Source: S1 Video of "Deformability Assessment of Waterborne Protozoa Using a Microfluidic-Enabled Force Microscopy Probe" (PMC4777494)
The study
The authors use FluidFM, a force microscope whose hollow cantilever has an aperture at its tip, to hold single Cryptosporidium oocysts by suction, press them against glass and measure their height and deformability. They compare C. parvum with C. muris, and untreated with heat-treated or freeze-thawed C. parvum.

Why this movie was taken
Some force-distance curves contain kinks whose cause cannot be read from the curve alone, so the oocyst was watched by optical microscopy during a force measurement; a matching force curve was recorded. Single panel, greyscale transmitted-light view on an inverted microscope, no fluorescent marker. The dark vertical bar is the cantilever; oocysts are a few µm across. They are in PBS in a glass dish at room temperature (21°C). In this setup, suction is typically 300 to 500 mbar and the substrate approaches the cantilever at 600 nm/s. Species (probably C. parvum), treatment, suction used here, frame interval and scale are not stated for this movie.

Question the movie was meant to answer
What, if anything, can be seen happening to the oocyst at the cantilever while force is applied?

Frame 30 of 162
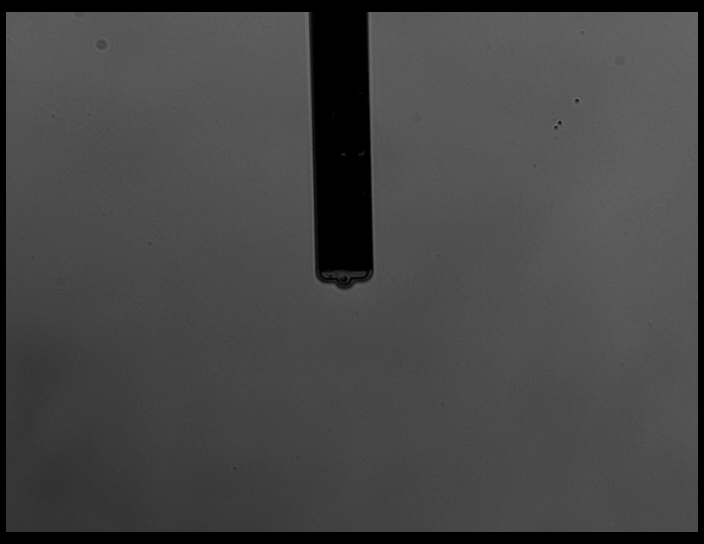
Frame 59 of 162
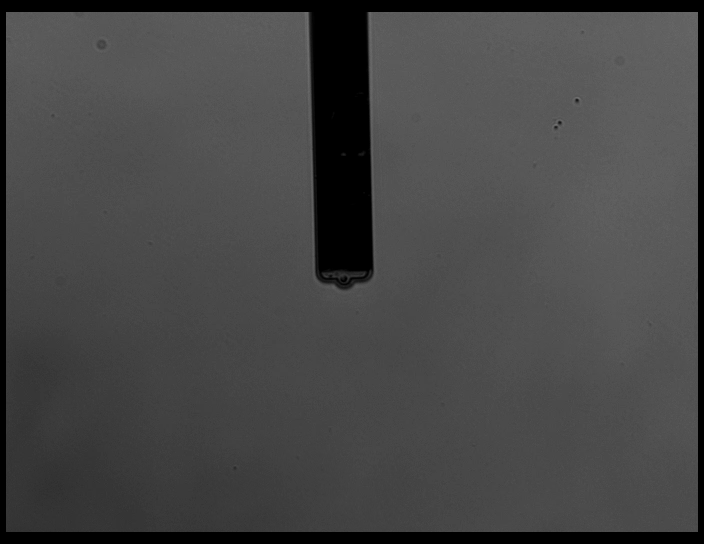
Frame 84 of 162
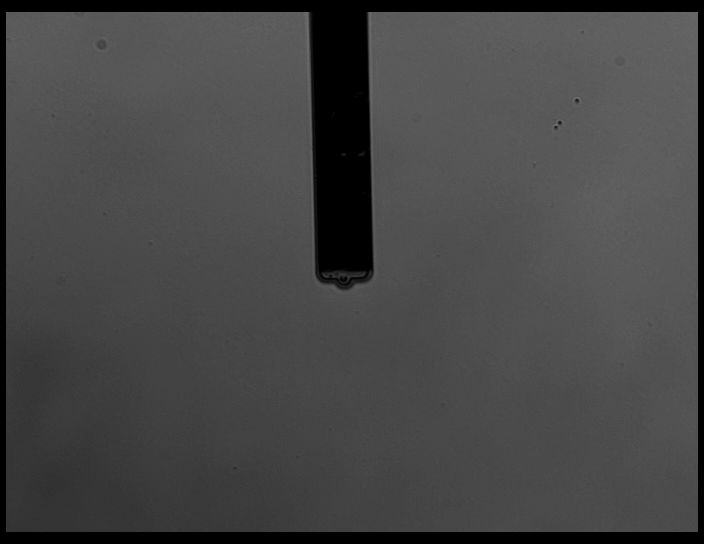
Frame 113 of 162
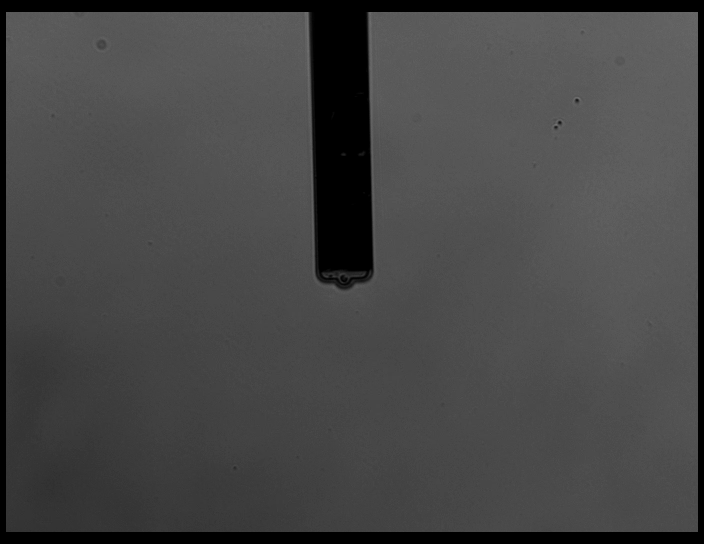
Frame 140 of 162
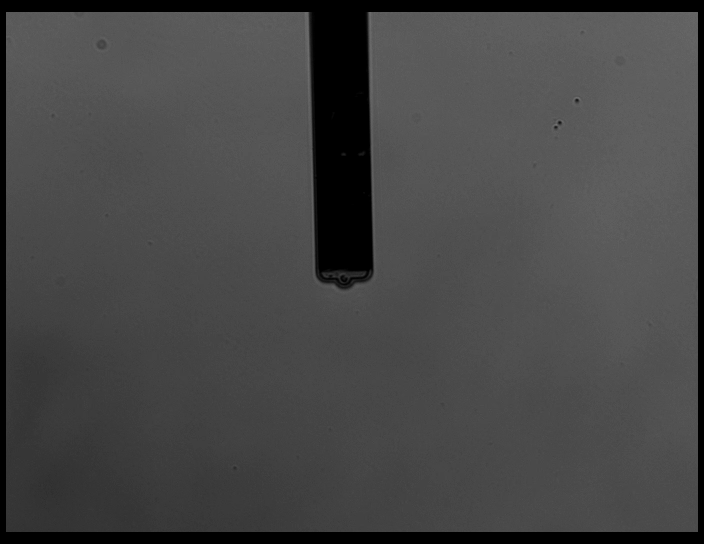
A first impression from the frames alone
The captured oocyst turns on its suction seat late in the probable approach, without bursting. Seen: after about 70 frames in one orientation, the gap in the oocyst's dark border swings by roughly 75° as seen along the pressing direction (frames 80 to about 92). The outline stays round, its radius stays within about 2%, its centre shifts by only a few percent of its width, and nothing is seen leaving. Inference: as load rises, the grip at the rim fails before the wall does. A kink in the force curve could then report slip or rolling of an intact oocyst rather than wall failure. A deformability value fitted across such a kink would mix wall mechanics with seat mechanics. Movement of the residual body and sporozoites inside a stationary wall could look similar.

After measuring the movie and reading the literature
Pressed oocyst turns in its suction holder
In the one oocyst filmed, a parasite oocyst held by suction turns by about 60 degrees near the end of the press without visibly bursting, which the source paper already reports for this video, and it does not turn back before the movie ends.

The question is whether an oocyst held by suction turns while pressed on glass, and whether that explains a kink in its force curve. There is one oocyst, one press and one movie. No surface mark, synchronised force record or second press exists, so cause and mechanism are untested here.

The oocyst's pattern does turn. After capture, the bright gap in its dark ring holds one direction for about 70 frames, swings steadily between about frames 80 and 92, then stops. The turn is about 60°, not 75°; matching early to late patterns gives 62°. The match is imperfect (r = 0.87) and contrast falls, so this is not a pure flat spin. The fitted outline grows 5.6%, against the reader's 2%. Rotating the early image artificially gives only 0.8-1.7%, so a tilt to a broader view is plausible, though the object is 7 pixels wide. The small centre shift can come from the fit alone.

It is not a focus effect. A proxy from the tip rises from frame 30, peaks at frames 92-93 and falls back by about 130, also when built without the turning frames. The shaft gives no clear peak, which counts against reading the proxy as an exact clock. The angle changes once and stays. No oocyst-sized matter leaves; faint leakage could be missed.

Whole-cell reorientation is the best explanation (0.85). Contents moving inside a still wall remain possible (0.1). 'The grip fails before the wall' says too much, because the oocyst stays held and the wall is unresolved.

The finding is already in the source paper. The video is titled for the rotation and the text links it to kinks. S5 Fig shows the matching curve, with a fall from about 44 to 22 nN, and its legend makes the link. Data on and above kinks are excluded from fits. Weaker suction gave more kinks at lower force, and S3 Fig links kinks to low apparent stiffness. The remaining figures do not show this event.

What is left is small. In this one oocyst the new direction holds for the remaining 70 frames while the tip proxy falls back. The paper says kinks repeat closely within one hold, which a turn that does not reverse would not readily produce. Whether this oocyst's kink repeated is not stated. Filming several presses in one hold with a shared clock would settle it.

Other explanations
1) Contents shift inside a stationary wall: about 0.1. For: the gap could be contrast from the contents; contrast and inner brightness also change. Against: an outline rise larger than the synthetic rotation gives, timing with the press, and the suction effect on kinks. No surface mark, so not excluded. 2) Wall buckling or local failure moves the contrast: about 0.04 as the sole cause; it could accompany the turn. For: the authors keep buckling open for kinks in general, and the change does not reverse. Against: a pattern that moves steadily through about 60° and keeps its form at r = 0.87, with no visible collapse. 3) Focus, tilt or drift artefact: less than 0.01. The proxy goes up and comes back; the angle changes once and stays. 4) Compression or cut artefact: less than 0.01. The change is steady over about 12 frames, while the regular frame-difference peaks elsewhere leave the angle alone.

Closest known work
PMC4777494 (source, opened): same video, event and explanation. What it lacks in the passages read: angle, frame timing, and whether the oocyst turns back. PMC3527581 (opened by keyword): FluidFM adhesion of yeast and mammalian cells held by underpressure; it measures detachment, and passages returned do not mention cell rotation. PMC7337302 (opened by keyword): FluidFM with single bacteria; minor effect of underpressure on adhesion; passages returned do not mention rotation or kinks. PMC6734308 (opened by keyword): sudden spikes in indentation curves come from slippage of or within the sample; general AFM statement, no filmed turning cell.

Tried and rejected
Focus or drift as the cause: rejected. Background specks as a height clock: jumped at about frame 33 and peaked on the frames used to build it, so not used. Cantilever shaft as a height clock: peak depends on the template, frame 72 or 102, so it does not support the turnaround time. Centre shift as evidence: dropped, a synthetic rotation makes a similar shift. Placing the force curve on the frames: at 600 nm/s and about 2 N/m the part from kink onset to curve end should last about 1 s, so 12 frames would need roughly 13 frames per second; the frame rate is unknown, so this is not a test. Literature searches showed no other filmed report of an oocyst turning under load; only openly licensed titles and abstracts were searched.

